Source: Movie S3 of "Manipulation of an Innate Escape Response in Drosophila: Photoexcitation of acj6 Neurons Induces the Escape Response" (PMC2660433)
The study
The authors made flies that produce Channelrhodopsin-2 fused to YFP (ChR2-YFP), a cation channel opened by blue light, in chosen cells using GAL4/UAS. They test whether light can control muscles, neurons and behaviour in larvae and adults. The channel needs all-trans retinal (ATR), supplied in the food.

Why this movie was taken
It is a test of the tool in the adult. ChR2-YFP is driven in muscle by MHC-gs-GAL4, a driver that becomes active only when flies eat RU486. For the matching figure, adults were fed 5 mM ATR and 200 µM RU486 for 3 days, then anaesthetised with CO2 and given sustained illumination. The view is a single panel through a microscope, including the abdomen; the orange-yellow colour is not described as a marker. A printed label gives the state of the stimulating light ("LIGHT OFF" in the first and last frames). Frame interval and scale are not stated.

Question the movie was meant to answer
Does the adult fly's body change in shape or position when the stimulating light is switched, and if so, where and when?

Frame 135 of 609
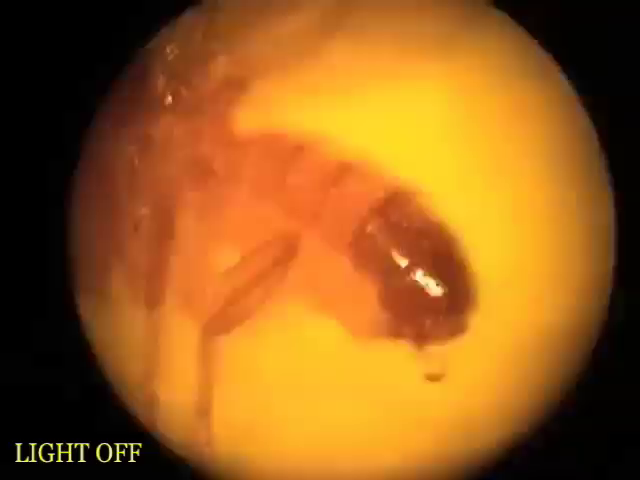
This is the abdomen of an adult fly, probably a male given the solidly dark posterior segments, with the thorax in shadow at its front and legs hanging beneath. Its wall is a series of stiff cuticle plates joined by flexible membrane. Segmental muscles span these joints, so their contraction can shorten, bend or compress the abdomen against its internal fluid. Normally, motor neurons release glutamate, the muscle membrane depolarises, and calcium entry and release from internal stores drive actin–myosin contraction.

ChR2-YFP should bypass the nerve: with retinal bound, blue light opens the channel and cations depolarise the muscle directly. RU486 feeding switches on the driver in adult muscle, including muscles outside the abdomen. CO2 suppresses spontaneous movement, and in larvae it is known to block glutamate responses at the neuromuscular junction, so a light-locked movement would point to the muscle itself.

With the light off, the channels should be closed and the muscles near rest. The abdomen is extended behind the thorax, its tip curving ventrally and its segment boundaries visible along the back; this is the baseline posture. A small, clear, droplet-like body lies just below the terminalia, possibly expelled fluid, though its origin is unknown. One frame cannot show whether the fly is still, and ChR2-YFP expression cannot be judged here.

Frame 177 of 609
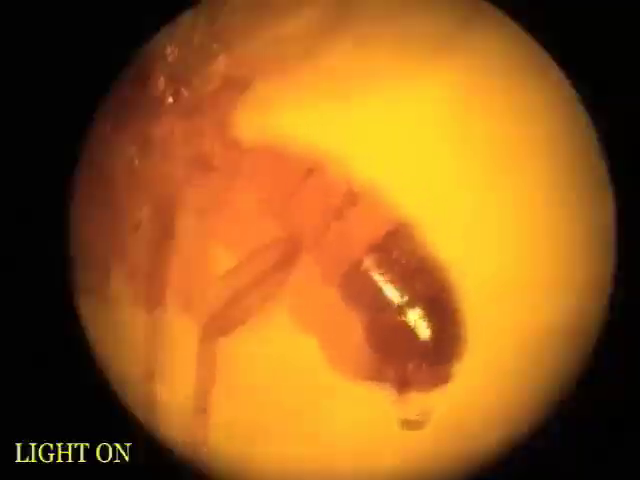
The abdomen bends ventrally soon after the stimulating light comes on, as expected if ChR2-YFP is depolarising its muscles directly. Throughout the light-off period, the fly held its resting posture, so CO2 was keeping spontaneous movement low. When the label first reads ON, the abdomen has barely moved. A few frames later its dark tip has swung down and slightly toward the legs, while thorax and legs stay nearly in place, which rules out a shift of the whole fly.

Whole-muscle activation should pull on both sides, so ventral bending suggests that the ventral muscles, or those at the abdomen's base, have the mechanical advantage. The soft ventral wall now bulges more roundly, probably because muscle tension compresses the internal fluid or folds the wall. The droplet-like body travels with the terminalia, so it is attached there.

One response without a no-retinal control cannot exclude a light or heat reaction, and the unknown frame interval prevents measuring latency.

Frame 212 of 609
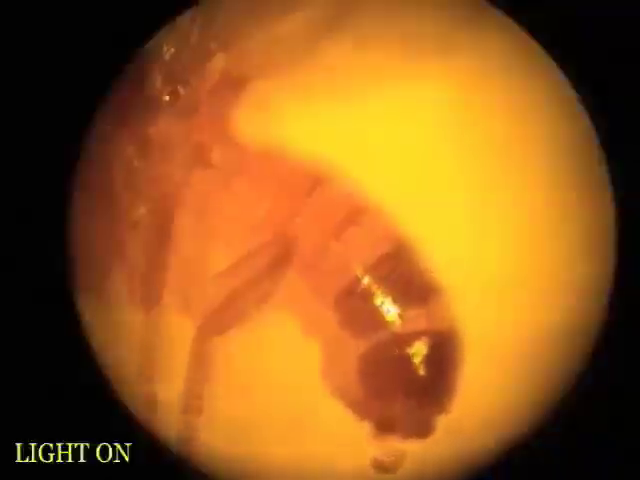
The abdomen now lengthens more than it curls, so pressure is probably doing part of the work. The front of the dark plates stops descending within about ten frames, yet the terminalia keep pushing out beyond it. The two dark posterior tergites, which overlapped at first, slide apart and expose a widening band of pale intersegmental membrane along the back. The rounded ventral bulge flattens, and the dark-plated end becomes roughly a quarter longer than at rest.

Dorsal longitudinal muscles should draw these plates together, so they are being overpowered here. In adult flies, the dorsal muscles are described as tergite retractors, the lateral ones as compressors, and the ventral ones contribute to folding the abdomen (PMC5702315). Probably the lateral muscles squeeze the wall and drive haemolymph backward, unfolding the joints, while ventral muscles hold the underside shorter. The earlier bulge was thus a passing stage.

More than half of the lengthening comes in the first fifteen frames, then slow creep follows with no relapse while the light stays on. Sustained posture fits a persistent ChR2 current; in other cells it falls to a lower plateau without vanishing. The hind tibia also swings outward by about 5°, opening the knee while the femur hardly turns, so leg muscles may be responding too, although passive loading is possible.

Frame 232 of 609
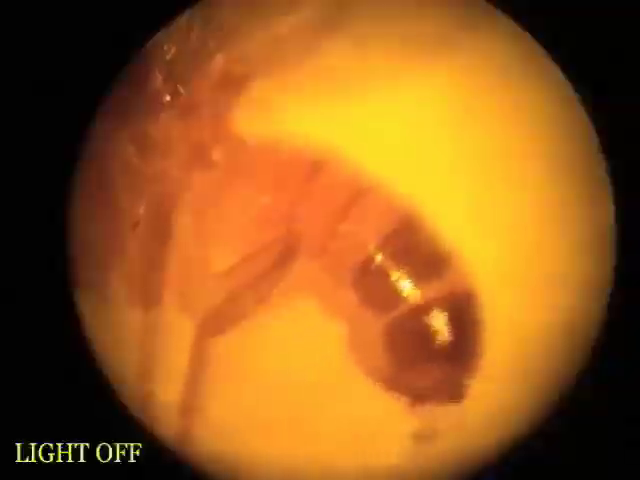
The abdomen starts to relax after the stimulating light is labelled off, but only after a delay. It keeps its curled, extended posture for roughly ten frames under the OFF label, and for most of that time still creeps slightly longer; then it lets go abruptly. The tip swings dorsally, away from the legs, the protruding terminalia draw back, and the pale membrane between the two dark tergites narrows. Smearing at the tip shows it is still moving quickly, and the thorax and hind leg barely move.

In other cells ChR2 closes within tens of milliseconds, and a muscle that has lost its drive should not go on lengthening the abdomen. The continued creep therefore suggests that the light was still on and the label turned OFF too early, although slow repolarisation and slow calcium removal could add to the hold. The recoil is then probably elastic: stretched membrane and bent cuticle spring back as pressure falls, perhaps helped by residual dorsal muscle tension. The frame interval is unknown, so no latency can be given.

Reversal around light-off strengthens the link to light and argues against permanent contracture, though heat or a visual response remains possible. The membrane is still partly exposed, so recovery is incomplete.

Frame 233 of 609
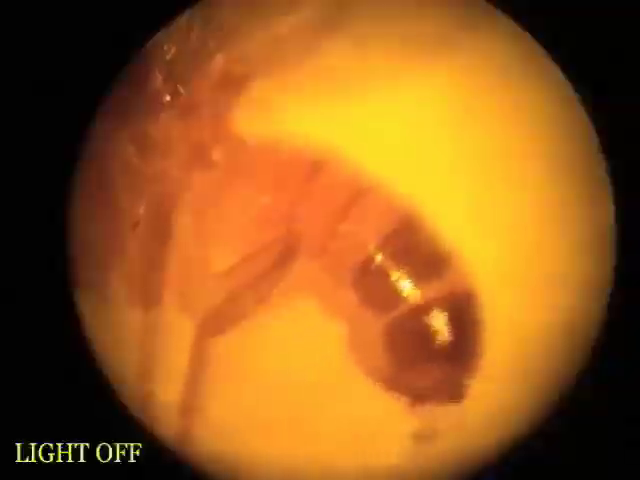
The abdomen shows no measurable further relaxation in this single-frame step. The tip, the terminalia and the strip of membrane still exposed between the two dark tergites all keep the partly recovered posture, and the thorax and hind leg are unchanged.

This is unlikely to be a real pause in the muscle. An abdomen recoiling fast enough to smear its tip should not stop dead within one frame, and the same smear persists here, so this is probably a repeated video frame. It therefore says nothing about whether relaxation has finished or whether some muscle tension remains after the light goes off. The fast contraction and this release advance at every second frame, so such repeats last only one frame and cannot by themselves create the roughly ten-frame hold or the abruptness of the release. The direction of recovery, back toward the resting posture, still stands.

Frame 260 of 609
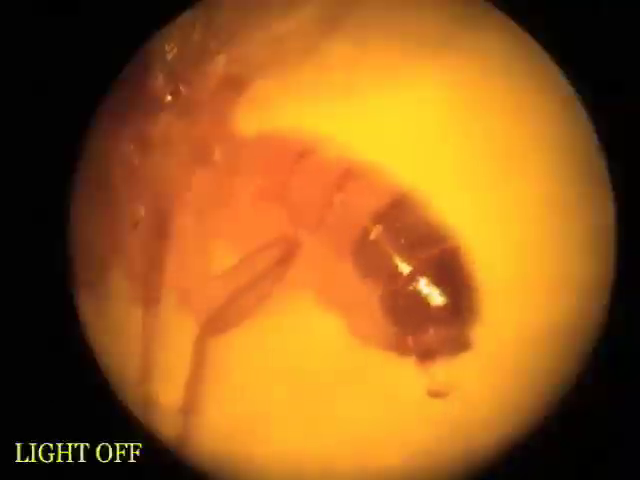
The abdomen makes most of its return here, quickly at first and then in a slow tail. Within about ten frames the two dark tergites slide back together, reducing the pale membrane between them to a thin seam, while the tip retracts and swings dorsally. After that the abdomen only creeps, and the terminalia settle with their droplet-like body still attached. The renewed movement supports reading the previous step as a repeated frame.

A fast-then-slow return fits a stretched, fluid-filled body losing its active load. Once the muscles squeezing it release, membrane and cuticle recoil and haemolymph can probably move forward again; the ventral wall behind the hind leg is rounder, consistent with that. The recoil then slows as elastic force runs down against tissue viscosity, or as the last muscle tension decays; the movie cannot separate these.

Recovery is large but not complete. The tip has regained nearly nine-tenths of its excursion and still rests slightly more ventral than before the light, and the dark-plated end stays a little longer. Slight residual tension, shifted haemolymph or stretched membrane could each explain this. Only a second light pulse would show whether the muscles can respond again.

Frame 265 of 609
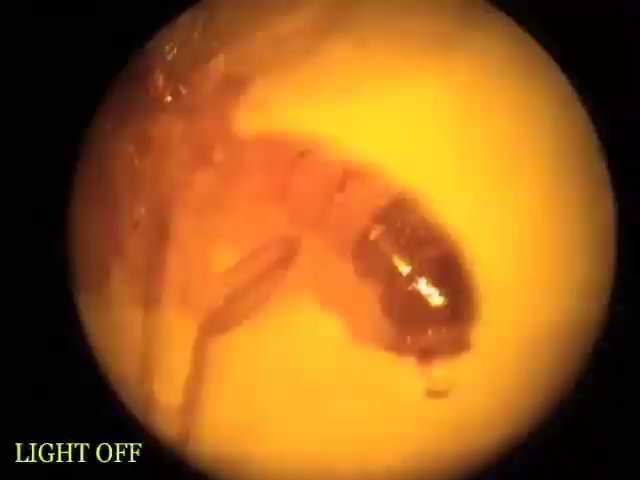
The abdomen holds its posture, with no measurable movement of the tip, terminalia, thorax or hind leg over these five frames. The slow tail of relaxation has therefore ended or become too slow to detect. Passive recoil of cuticle and membrane is probably now close to balance with internal pressure and any remaining muscle tension, although stillness alone cannot show that the muscles are fully repolarised.

The pale seam between the two dark tergites vanishes in one step as the picture is refreshed and fine detail on the abdomen sharpens, while the plates do not shift. The tergites had therefore probably slid back into overlap a little earlier, and the seam was a leftover of video compression rather than membrane folding away now.

The fly also makes no spontaneous movement with the light off, consistent with continuing CO2 anaesthesia and giving a steady baseline for any further light pulse.

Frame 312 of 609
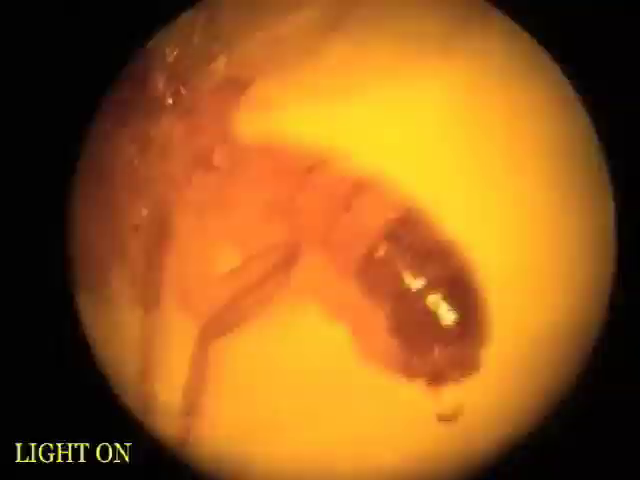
The abdominal muscles respond again, so the earlier contraction and relaxation left them excitable. The fly holds still through the rest of the dark period, and the abdomen is already moving in the first frames labelled ON. A movement returning with the light, from so steady a baseline, is hard to attribute to spontaneous activity. It fits ChR2-YFP depolarising the muscle again, though heat or a visual reaction still needs a no-retinal control.

This time the abdomen starts by pushing backward: the front of the dark tergites and the tip shift away from the thorax almost together, with hardly any ventral bend, and a few frames later both swing ventrally. The first response bent ventrally from the start. Thorax and hind leg shift very little, so the push comes from the front abdominal segments, which lengthen or straighten slightly before they bend. Perhaps squeezed haemolymph, or dorsal muscles lifting the base, acts just before the ventral muscles win. The dark tergites have not clearly parted, so the joint between them has yet to open.

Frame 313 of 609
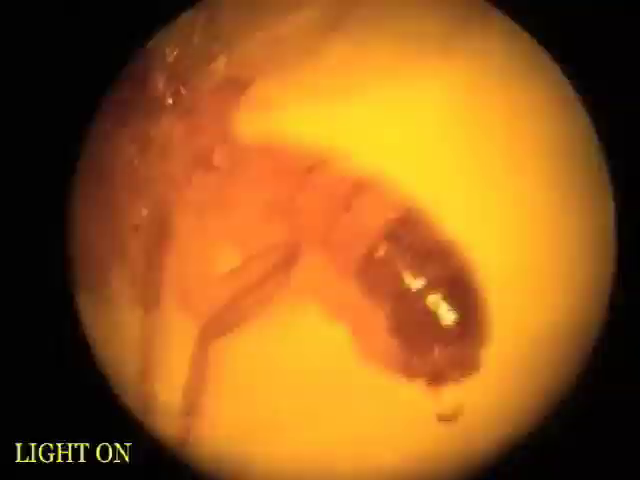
The abdomen makes no detectable further movement in this single-frame step: the ventral bend is held, the two dark tergites have not parted further, and the terminalia, thorax and hind leg are unchanged. The muscles are probably still under ChR2-YFP drive, since the light remains on and the abdomen shows no rebound toward rest.

This cannot be read as a plateau in force. The two frames look essentially identical, as in the still step during the first relaxation, so this is probably another repeated video frame. A single repeated frame hardly changes the order of the onset, a backward push followed by the ventral swing, but the unknown frame interval still prevents any measure of how fast the muscles depolarise and shorten. Whether the dark tergites will be driven apart, as they were in the first response, remains open.

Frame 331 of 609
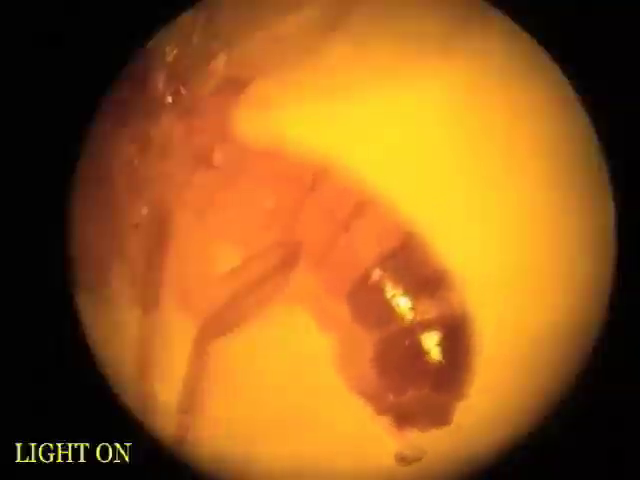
The second response now swings ventrally and telescopes at the same time. Within a few frames pale intersegmental membrane shows along the back between the two dark tergites, while the front of those plates is still descending, and it widens as the plates slide apart. The terminalia push out behind them while the tip swings further down and toward the legs. The abdomen becomes longer and slimmer, and the thorax and hind leg barely move.

Because this joint opens during the bend, internal pressure probably rises while the basal muscles are still shortening, rather than building up afterwards. Opening on the dorsal side fits a ventral wall held shorter by its own muscles. Displacement is greatest early, then slows unevenly, as expected when stretched membrane increasingly resists the load.

Renewed motion supports the previous still step being a repeated frame. Repetition strengthens the link to light and shows no obvious loss of response, but heat or a visual reaction remains possible.

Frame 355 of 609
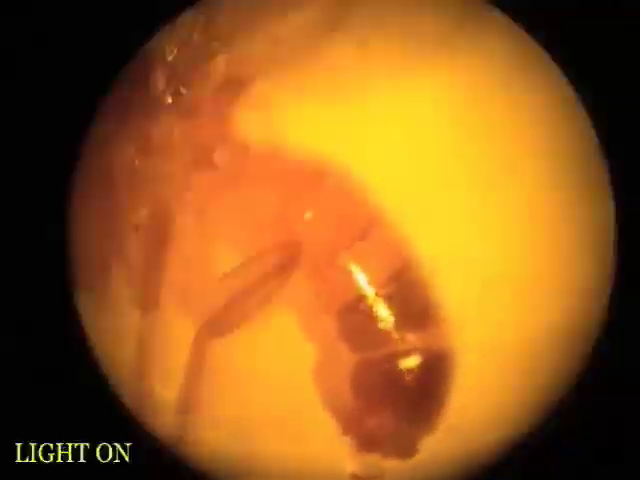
The abdominal muscles are still pulling under light and bend the abdomen further, at a nearly steady pace until movement stops just before the end of this interval. The front of the dark tergites now descends as far as the tip, so the dark-plated end is carried along while the base and front segments do the bending. Those segments arch strongly along the back, and the plates are carried well beyond their position at the height of the first response.

The pale membrane between the two dark tergites forms a continuous band from the back to the flank, so this joint has opened around the side as well. Along the back, however, it hardly widens and the dark-plated end gets no longer: its telescoping is already near its limit. Ventral muscles near the base are probably shortening steadily against a body already pressurised.

The stop without rebound fits sustained ChR2-YFP depolarisation working against stretched membrane and folded ventral wall. The larger bend could reflect a longer or stronger stimulus, or a wall already loosened by the first response. Posture alone cannot separate these, and it does not exclude heat or a visual reaction.

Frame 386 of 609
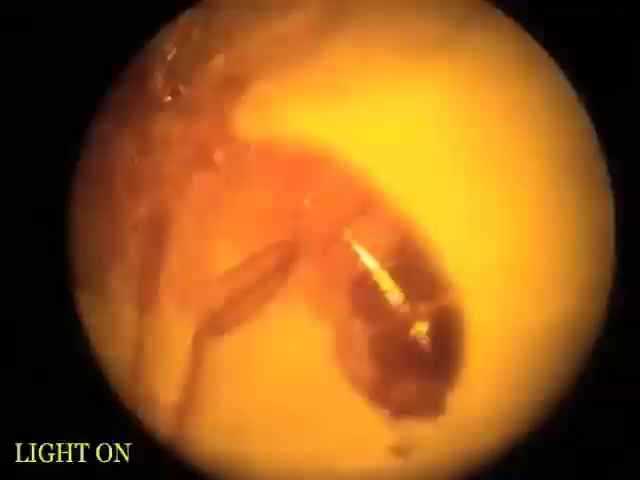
The abdomen holds its curl and extension for about twenty frames, then relaxes abruptly while the label still reads ON. During the hold, tip and membrane band barely move, so muscle force probably balances the stretched wall. The release starts slightly, then within about five frames the tip retracts and swings dorsally, away from the legs. The membrane between the dark tergites narrows to a seam and the ventral wall rounds out, while the thorax and hind leg hardly move. This repeats the first recoil, probably driven by elastic cuticle and membrane as internal pressure falls.

The timing is unexpected. The light may already be off with the label lagging, or the muscles may be losing tension under continued light through channel desensitisation, fatigue or inactivation of the voltage-gated calcium channels; in larval body-wall muscle, L-type channels are needed for excitation–contraction coupling (PMC7573238). The sudden release after a steady hold favours a label error, but cannot prove it. The roughly ten-frame hold after OFF in the first response is therefore not reliable evidence of slow muscle relaxation.

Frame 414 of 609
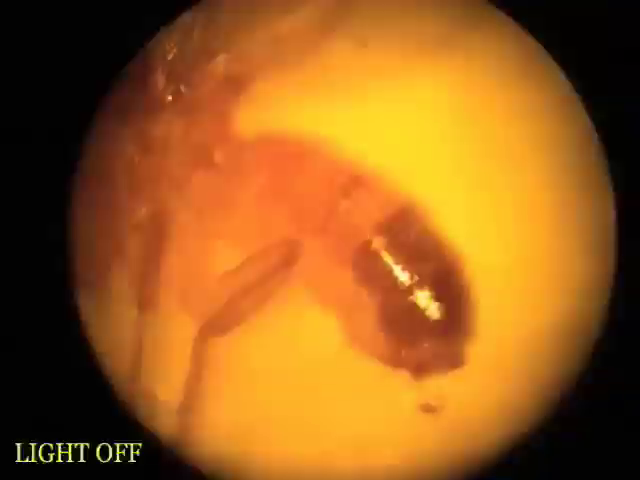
The abdomen makes most of its second relaxation, repeating the fast-then-slow return of the first. About half of the recoil in this interval comes within the first five frames, as the tip retracts and swings dorsally; it then slows to a creep that has not quite ended. The membrane between the two dark tergites narrows to a seam, which then disappears as the plates slide back into overlap. The front segments lose some of their arch, while the thorax and hind leg barely move. Muscle drive has probably ended, leaving stretched cuticle and membrane to recoil as haemolymph pressure falls, with tissue viscosity or residual tension slowing the tail. The tip has regained roughly four-fifths of this response's excursion and rests more ventrally than before the second light period.

The label turns OFF within five frames of the previous view, during this recoil, so a slightly late label explains the early release better than desensitisation or fatigue under continued light. Two large reversals argue against a fixed contracture, but the incomplete return leaves room for slight residual tension, and neither excludes heat or a visual reaction.

The droplet-like body hangs from the terminalia by a fine strand, so it is a passive attachment, perhaps dried secretion.

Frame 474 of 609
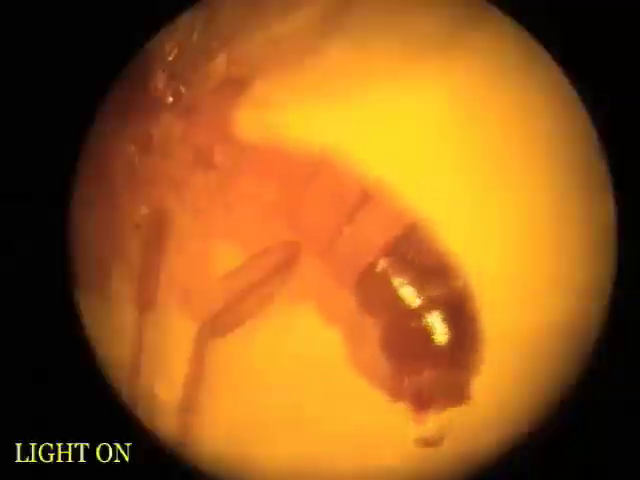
The abdominal muscles respond to the light a third time, so two earlier rounds of contraction have not exhausted them. The slow tail of the last relaxation fades early in the dark period; the fly then stays still, including for about twenty frames under the ON label. The abdomen then shifts backward as a whole, the front of the dark tergites and the tip together, and a few frames later swings ventrally from its base and lengthens. The back dips behind the thorax, the tip moves farther than the front of the dark tergites, and a front segment boundary becomes clearer, while the thorax and hind leg stay put.

The backward push before the bend repeats the onset of the second response but not the first. It suggests that the front segments lengthen or straighten slightly before the ventral muscles dominate, perhaps because internal pressure rises at once. Membrane is just starting to show on the back between the two dark tergites.

In other cells ChR2 opens within milliseconds, so the delay is more probably a label mismatch than slow channel activation, although slow force build-up remains possible. Repetition strengthens the link to light, but not the case against heat or vision.

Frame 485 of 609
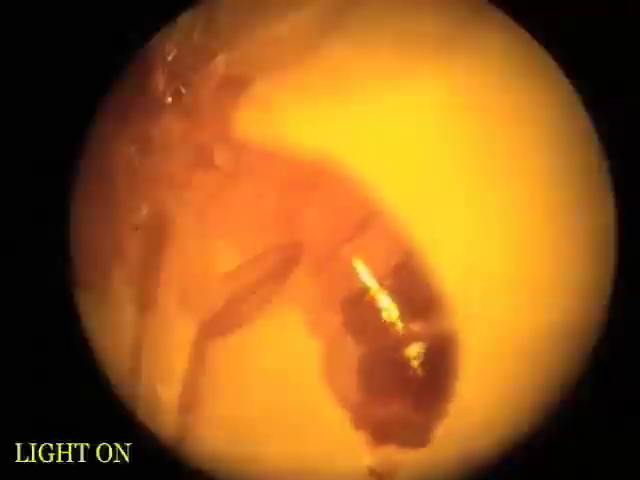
The muscles now drive the third response through its fast phase: the abdomen curls strongly toward the legs, slowing toward the end of the interval but still moving. The front of the dark tergites moves roughly three-quarters as far as the tip, and the back arches more steeply behind a nearly fixed thorax and hind leg. Most of this swing therefore comes from bending near the base, probably by muscles acting on the first segments.

Telescoping runs alongside it. Pale membrane appears clearly at the dorsal edge between the two dark tergites within the first few frames and widens during the swing, while the terminalia push out slightly. As in the second response, this joint opens during the bend, so pressure probably rises while the basal muscles shorten. The gap is still narrow and the ventral wall still bulges, so extension is incomplete.

The slowing, without rebound, suggests that contraction is meeting stiffer, stretched cuticle and membrane, although fading ChR2 current could contribute.

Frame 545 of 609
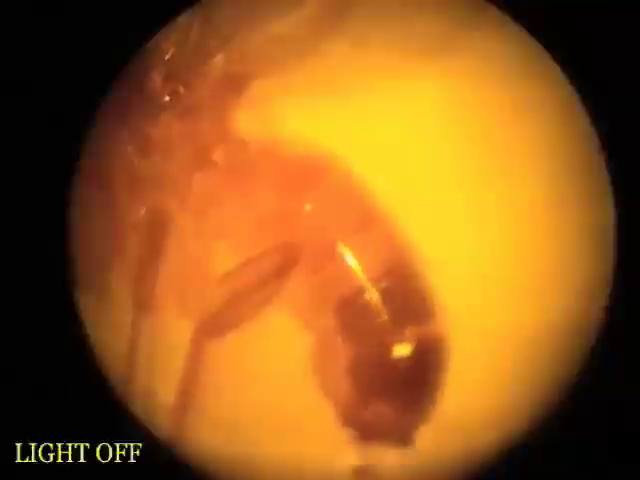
The third contraction peaks and holds, and the abdomen has just begun to relax with the light labelled off. While the light is on, the muscles keep curling it slowly: the base bends about as far as in the second response, the terminalia creep toward the legs, and membrane shows between the two dark tergites on the back. That gap stays narrower than in either earlier response and is not seen to open around the flank. The base thus bends far more than in the first response while this joint telescopes less, perhaps because the earlier stretch left the front segments more compliant, though a changed viewing angle or stimulus could contribute.

Movement then almost stops, so muscle force and fluid pressure probably balance the stretched wall. The curl is held, even deepening very slightly, for about ten frames after the label first reads OFF. The terminalia then draw back, the dorsal gap narrows and the base starts to unbend, all within a few frames, so shortening and unbending begin together as active load falls.

Release follows OFF this time, as in the first response but not the second, so the label's offset varies and cannot give relaxation latency. Three light-linked cycles show a repeatable response, but heat or vision still needs a no-retinal control.

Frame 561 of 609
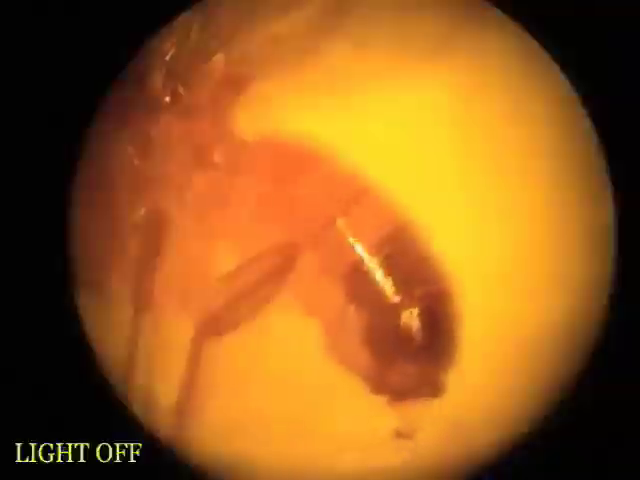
The abdomen is now undoing its bend and its extension together, so the muscles near its base have probably let go too. The tip retracts and swings dorsally, away from the legs, most quickly in the first eight or so frames and more slowly by the end. The front of the dark tergites moves roughly two-thirds as far as the tip while the thorax and hind leg stay fixed, so much of this return comes from segments farther forward. The membrane between the two dark tergites narrows mainly early, leaving a thin pale seam.

Because shortening and unbending run in parallel, one falling load probably controls both: pressure drops as muscle tension decays, letting stretched joints close while bent cuticle springs back.

A third reversal with the light off again argues against a fixed contracture. The remaining seam and slowing movement show that recovery is not yet complete.

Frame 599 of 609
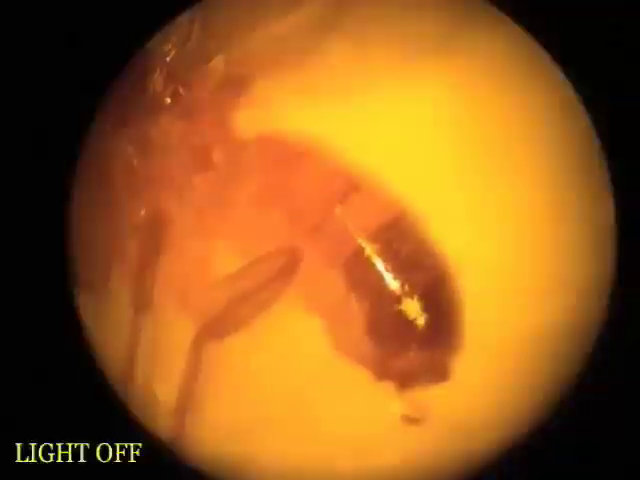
The abdomen ends its third relaxation and comes to rest, but not at its original posture. Over roughly the first twenty frames the terminalia draw in and the tip creeps dorsally, while the seam between the two dark tergites closes as the plates return to overlap. After that, nothing measurable moves. This slow, fading tail matches the earlier two and fits stretched membrane and cuticle recoiling against viscous tissue, or the last muscle tension decaying. The tip has regained about four-fifths of this response's excursion and lies more ventral than after either earlier recovery, so slight residual tension, displaced haemolymph or stretched membrane may be accumulating.

Across the three cycles the thorax barely moved, but the hind leg did: its tibia has swung outward by roughly 8°, opening the knee, mostly during the first light period, and has not returned. The driver should also act in leg muscles, and this could be their response, held by joint friction or by opposing muscles; passive loading is also possible. The change is small, perhaps because activating both flexors and extensors mainly stiffens a joint.

Three contractions, each reversing around light-off, support repeatable, largely reversible control, but a no-retinal control is still needed to exclude heat or vision.

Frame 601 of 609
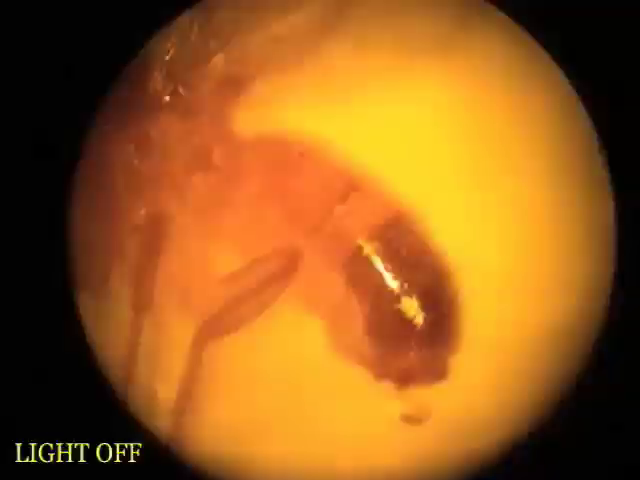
The abdomen stays at rest with the light off, with no measurable movement of its wall, the thorax or the hind leg across these two frames. The two dark tergites remain overlapped and the tip keeps its curve, so the third relaxation has run its course. Stretched membrane and cuticle are probably back near balance with internal pressure and whatever resting tension the muscles keep.

The boundary between the front segments and the outline of the droplet-like body below the terminalia sharpen in a single step, along with fine detail elsewhere, which points to a video-compression refresh rather than a twitch. The same effect could have hidden a last trace of slow creep just before, so the stillness I described at the end of the previous interval is less certain than I implied.

The quiet posture fits continuing CO2 anaesthesia, but does not show that the muscles are fully repolarised.

